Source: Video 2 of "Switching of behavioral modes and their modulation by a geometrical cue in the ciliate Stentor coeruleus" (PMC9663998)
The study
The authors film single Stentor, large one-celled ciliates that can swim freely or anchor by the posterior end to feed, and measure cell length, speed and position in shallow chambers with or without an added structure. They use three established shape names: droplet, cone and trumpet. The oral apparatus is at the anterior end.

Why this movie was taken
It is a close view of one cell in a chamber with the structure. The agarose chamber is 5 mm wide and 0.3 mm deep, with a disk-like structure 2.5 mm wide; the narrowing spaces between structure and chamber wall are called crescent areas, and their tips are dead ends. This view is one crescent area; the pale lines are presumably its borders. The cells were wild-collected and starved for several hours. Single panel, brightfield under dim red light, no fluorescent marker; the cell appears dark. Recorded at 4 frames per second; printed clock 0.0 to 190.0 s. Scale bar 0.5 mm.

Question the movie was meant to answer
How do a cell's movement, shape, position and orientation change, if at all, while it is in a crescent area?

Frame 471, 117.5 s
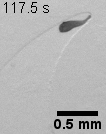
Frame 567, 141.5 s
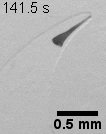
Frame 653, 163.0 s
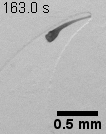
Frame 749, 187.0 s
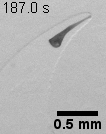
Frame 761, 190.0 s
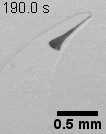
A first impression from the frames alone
Anchored withdrawal without a twitch, in which the stalk arches as if pushed. Seen: from 172.5 to 175.5 s the cell shortens smoothly from about 0.6 to 0.26 mm at no more than 0.17 mm/s, stays attached and keeps a squared oral end (173.5 and 179.0 s). The stalk arches near the holdfast early on. Established: a full myoneme contraction takes about 20 ms and rounds the cell. Inference: a pulling stalk should be straight, so an arch suggests compression, with the body driven backward by ciliary reversal. One-sided, graded myoneme tension could also make a hook. This may be a separate slow-retreat behaviour that spares the oral end and the attachment. Smaller retreats at 80-81, 86-88 and 116-117.5 s may be the same act.

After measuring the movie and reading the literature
Anchored Stentor slowly withdraws onto its bending stalk
In one filmed withdrawal, a trumpet-shaped Stentor still glued by its tail in a dead end slid back over about three seconds while its stalk arched and shortened, kept its mouth end open, and then re-lengthened far faster than the paper's cells do after a full contraction.

In one withdrawal by one cell, an anchored Stentor pulled back without the familiar millisecond twitch. Between 172 and 176 s the stretched trumpet shortened from 646 to about 281 um of contour. Its oral end moved at no more than 0.18 mm/s, stayed broad and square, and the holdfast did not let go. The paper's trumpet-to-droplet contractions have time constants of 2 and 16 ms, and re-extension takes 40 s. Here re-extension took about 3 s, with a spring outward at 0.28 mm/s. The observation is confirmed, and a single ordinary contraction is excluded.

What drives it is untested. No beat, flow or inhibitor can be read from this movie, and 0.5 s sampling cannot order the first steps. The arch itself is real: stalk bending near the base rises from 12 +/- 4 to 47 degrees by 173.0 s, when the proximal stalk has hardly thickened. A stalk that only pulls should straighten, so a body driven backward, presumably by reversed cilia, is a reasonable inference.

Much speaks against that as the full account. Arching uses up under a tenth of the lost reach; the rest is projected stalk contour that disappears into a short dark hook, while the body keeps roughly its length. The upper stalk is already thickening at 172.5 s, when bend is still within its earlier range, and after the spring-back the cell remains about 12% short with a thicker stalk. The stalk also bowed at 162-165 s without any retreat. Of four smaller shortenings, bending rose with shortening in two, rose then fell in one, and changed side in one. Slow graded contraction is nearly as likely as a push, and out-of-plane looping probably contributes. The late hook may only reflect a wide body wedged above a holdfast on the inner wall. A volume test was too weak to decide.

The authors saw the event. Their text checks-120 s of Figure 4K 'the bending behavior', the 108 s panel is this shortened cell, and Figure 4M plots a narrow dip there. Supplementary Figure 9 has dips of similar look in other cells, but without images they cannot be counted. No passage read gives a rate, a distinction from contraction or a cause. Their other two movies contain no whole anchored cell. The nearest related work is backward swimming of Paramecium in a dead end and membranelle reversal in Stentor.

What remains is modest: an event already shown, now with a measured rate, arch and recovery, whose mechanism is open. High-speed film with beads, comparing beat direction with local stalk width, would decide between push and pull.

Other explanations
1. Slow, graded, asymmetric contraction or active bending, strongest in the stalk: about 38%. For: contour shortens in projection, thickening starts at the neck with or before the arch, residual shortening persists, and the cell bows without retreating at 162-165 s. Against: fast recovery; bend side changes at 116-118 s, although a twisting cell could do this.
2. Out-of-plane loop or tilt in the 0.3 mm deep chamber as main cause: about 10%, and probably a contributor. For: dark dot at the holdfast beside a pale strip at 178-179 s, darkest pixels from grey 86 to 56, optical signal from about 160 to 143. Apparent volume is steady at 1.8-2.3e6 um3, but the thin stalk is only about 10% of it, so this test is weak.
3. Steric guiding: a wide body drawn into a wedge must ride above a holdfast on the inner wall, giving a hook even under pull. Likely for the late hook (after about 174.5 s), not for the arch at 173.0 s; about 6% as the whole explanation.
4. One standard all-or-none twitch: under 1%. The paper's times are 2.1 and 15.6 ms; this took about 3 s over successive frames and left the oral end square.
5. Tracking or splice artefact: excluded; visible in every frame viewed.

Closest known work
Nearest: PMC9663998 (opened, source): same event shown, named 'bending behavior' and plotted. Left as new: its slow rate, the arch with a nearly unthickened proximal stalk, loss confined to the stalk, and the two-stage fast recovery, in one event.
PMC4052044 (opened): Paramecium in a dead-ended capillary backs for 2-10 s or 10-15 s. Same: seconds-long ciliary backing in a dead end. Differs: free cell, no stalk, and it backs out of the dead end rather than into it.
PMC7017328 (opened): flows around Stentor; states membranelle beating can be reversed (citing Bannister and Tatchell 1968). Differs: no slow withdrawal or stalk arching in the passages read.
From general knowledge, not opened: Jennings 1906 and Dexter 2019 describe attached Stentor roeselii bending, reversing cilia and contracting as separate responses; a lead only. Searches found no paper on arching or buckling of an attached Stentor stalk; coverage is limited to openly licensed papers, titles and abstracts.

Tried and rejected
Percentile background in the first segmentation, rejected because it erased the stalk tip. Apparent-volume conservation as a test of hidden folding: too weak, because the stalk is about 10% of the volume. Stalk/body boundary at 60 um width: ill-conditioned because width has a plateau there, so width ranges were used. Tangents at the first point of the stalk are noisy in the smaller episodes. Ordering of bend against shortening below 0.5 s: not resolvable. Length drops in Video1: attributed to loss of the thin tail. Digitising Figure 4M and S9: image files not reachable, read by eye. The first version of this report gave the push 55%; lowered after counting the smaller episodes and the bowing without retreat.

